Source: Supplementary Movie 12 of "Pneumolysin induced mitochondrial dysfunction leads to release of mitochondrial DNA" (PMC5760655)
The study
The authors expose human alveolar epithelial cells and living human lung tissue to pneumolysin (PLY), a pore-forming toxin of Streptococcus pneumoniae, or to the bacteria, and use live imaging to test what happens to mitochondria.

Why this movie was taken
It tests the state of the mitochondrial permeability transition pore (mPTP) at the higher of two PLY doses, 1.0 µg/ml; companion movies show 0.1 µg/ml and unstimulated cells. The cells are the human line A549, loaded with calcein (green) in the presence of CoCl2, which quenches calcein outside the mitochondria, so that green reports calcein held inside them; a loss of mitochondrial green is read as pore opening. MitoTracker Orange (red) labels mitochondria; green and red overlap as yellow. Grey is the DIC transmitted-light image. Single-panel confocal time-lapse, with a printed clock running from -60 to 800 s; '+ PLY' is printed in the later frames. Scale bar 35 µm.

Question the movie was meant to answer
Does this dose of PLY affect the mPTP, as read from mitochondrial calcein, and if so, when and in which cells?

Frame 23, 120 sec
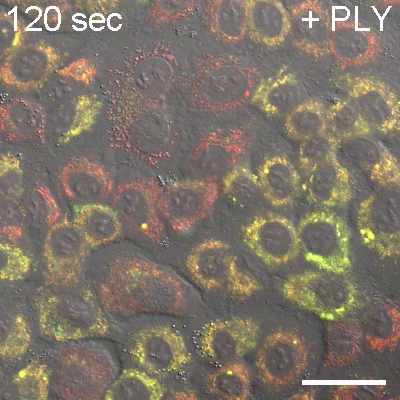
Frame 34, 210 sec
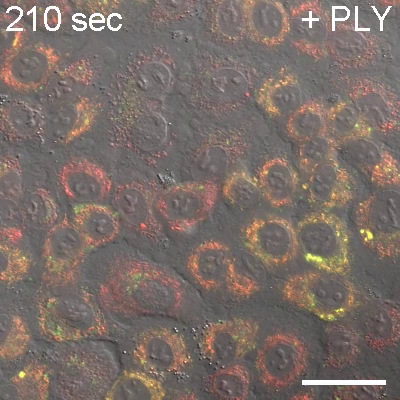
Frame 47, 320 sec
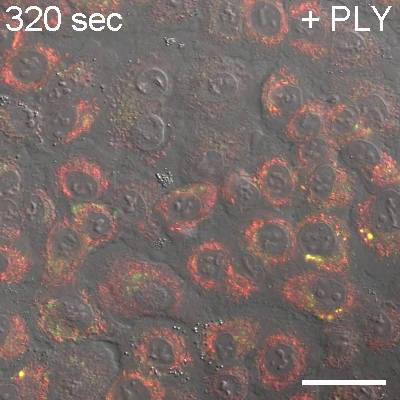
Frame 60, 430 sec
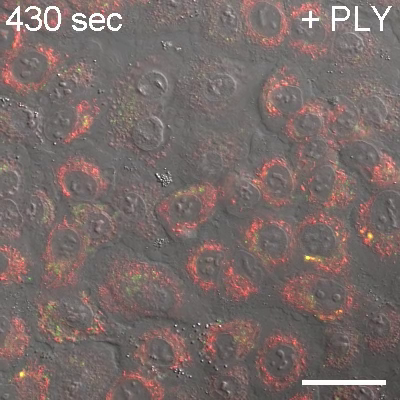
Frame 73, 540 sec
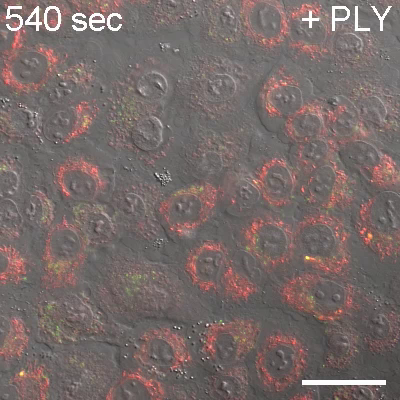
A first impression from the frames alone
Green signal seems to return, or be unmasked, in cells that had already lost or never had calcein. The crescent cell is almost purely MitoTracker-positive at 100-130 s, yet shows a green haze by about 180-210 s that stays. The right central cell has almost no green before toxin and carries green-yellow speckles along its upper edge from about 250-380 s onward. A one-way pore opening or progressive cobalt quenching predicts only loss. Possible causes: oxidised flavin autofluorescence after respiratory collapse, residual calcein dequenching as cobalt leaves or is bound, less energy transfer from calcein to a fading MitoTracker, or calcein redistributing into other compartments. Rivals: fading MitoTracker shifts the merged hue without any green gain, and focus seems to change between 150 and 180 s.

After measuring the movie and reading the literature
Leftover green speckles, not a return of green
In toxin-treated lung cells the green that seems to come back is mostly faint green that never left and became easier to see as the brighter green and red around it faded.

What cannot be tested comes first: without separate channels, a z-stack or dye-free controls, the source of the residual green is unknown. What can be tested is whether green returns, and at the level of whole cells it does not.

Of 59 cell-like regions, 58 lost more than 70% of their green. None then regained more than 2 units or 10% of its starting value; the largest rise was 1.51. At the three sites named by the first reader, the count of cell-level returns is 0 of 3.

In the crescent cell, green drops from 59 units to 7.4 by 120 s and keeps falling to 5.0 at 210 s, as red falls from 52 to 31 to 20. The pixels that form the haze go from 16.0 to 13.5 between 120 and 210 s while the rest of the crescent drops from 15.8 to 6.8. The haze is what is left. The patch in the first-affected cell only declines.

The right central cell is less tidy. It was not free of green before toxin: its upper rim shows orange-green speckles from the first frames, and the 60 greenest pixels in that box stay near 29 units. But the 20 greenest rise from 34 to 42, dip, reach 43 and return to 34, and one of three late speckles sits where a fixed position held little green before. The cell edge visibly draws in over the same period, and red in a fixed patch rises as well, so movement is the simpler account. A small local gain is not excluded.

The limit matters. A synthetic gain of 8 display units in the haze survives compression clearly, 4 units barely, 2 units not at all. Changes of a few units, including the haze's +1.1 between 150 and 180 s, are therefore not evidence either way.

Late-green pixels were relatively greener before toxin clearly in 3 of 5 cells, weakly in 1 and not in 1. A distinct vesicle pool or autofluorescence is possible; mitochondria that had not opened are too.

Fig. 3E shows the same fall to a low plateau without recovery, averaged over about 250 cells. Calcein brightening by cobalt efflux has been reported in cardiomyocytes (PMC5487341), but it requires a rise. The low-dose movie has an early brightening before loss, a different event with focus not excluded.

Verdict: mainly unmasking, helped by merge colour and cell movement.

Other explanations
1. Real local green gain (flavin, cobalt leaving, less energy transfer). For: top-20 rim pixels +8 units at frame 30 and +9 at frame 60, with the box's brightest red falling; haze +1.1. Against: not sustained (34 at the end), rim-box total falls by half, no region gains above 1.51. A gain under about 4 units in a small patch would be missed. About 7%.
2. Focus or movement alone. For: the right cell's upper edge visibly draws in and slopes after frame 34; DIC contrast shifts; the fixed rim patch gains red too. It is the likely reason for the rim rises, but not for persistence at the other 2 sites. About 5% as sole cause.
3. Codec and colour. For: chroma blocks, and red bleed that makes red pixels look less green. Contributor; residual green stays at the same sites for hundreds of seconds, so it is not codec alone. About 1%.
4. Calcein redistributing into vesicles: overlaps rival 1; untested.

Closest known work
PMC5487341 (opened, passages): nearest real form of the proposed event. In calcein/cobalt cardiomyocytes, EGTA with A23187 raised calcein fluorescence, attributed to possible cobalt efflux. Same assay; differs in cell, trigger and in showing a rise, which is not found after loss here.
PMC4879635 (opened, passages): cobalt-calcein in fibroblasts; rapid loss on opening; no return mentioned in passages read.
PMC5760655 (source; opened, passages): same experiment, plateau without recovery.
PMC3471854 and PMC3950152 (search listing only, not opened): green mitochondrial autofluorescence, and intravital calcein imaging; leads only.
Left as new: nothing beyond a caution about reading merged colours.

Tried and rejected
A first rim box placed too low. The fixed-pixel rise map: its hotspots were mostly cell edges with red rising together, and it lights up most in the unstimulated movie, so it was rejected as motion-prone. Comparing cell-scale rises with movies 13 and 14 (14 and 18 units) is a weak positive control because some of those rises are motion with red rising too; the injection test replaces it.

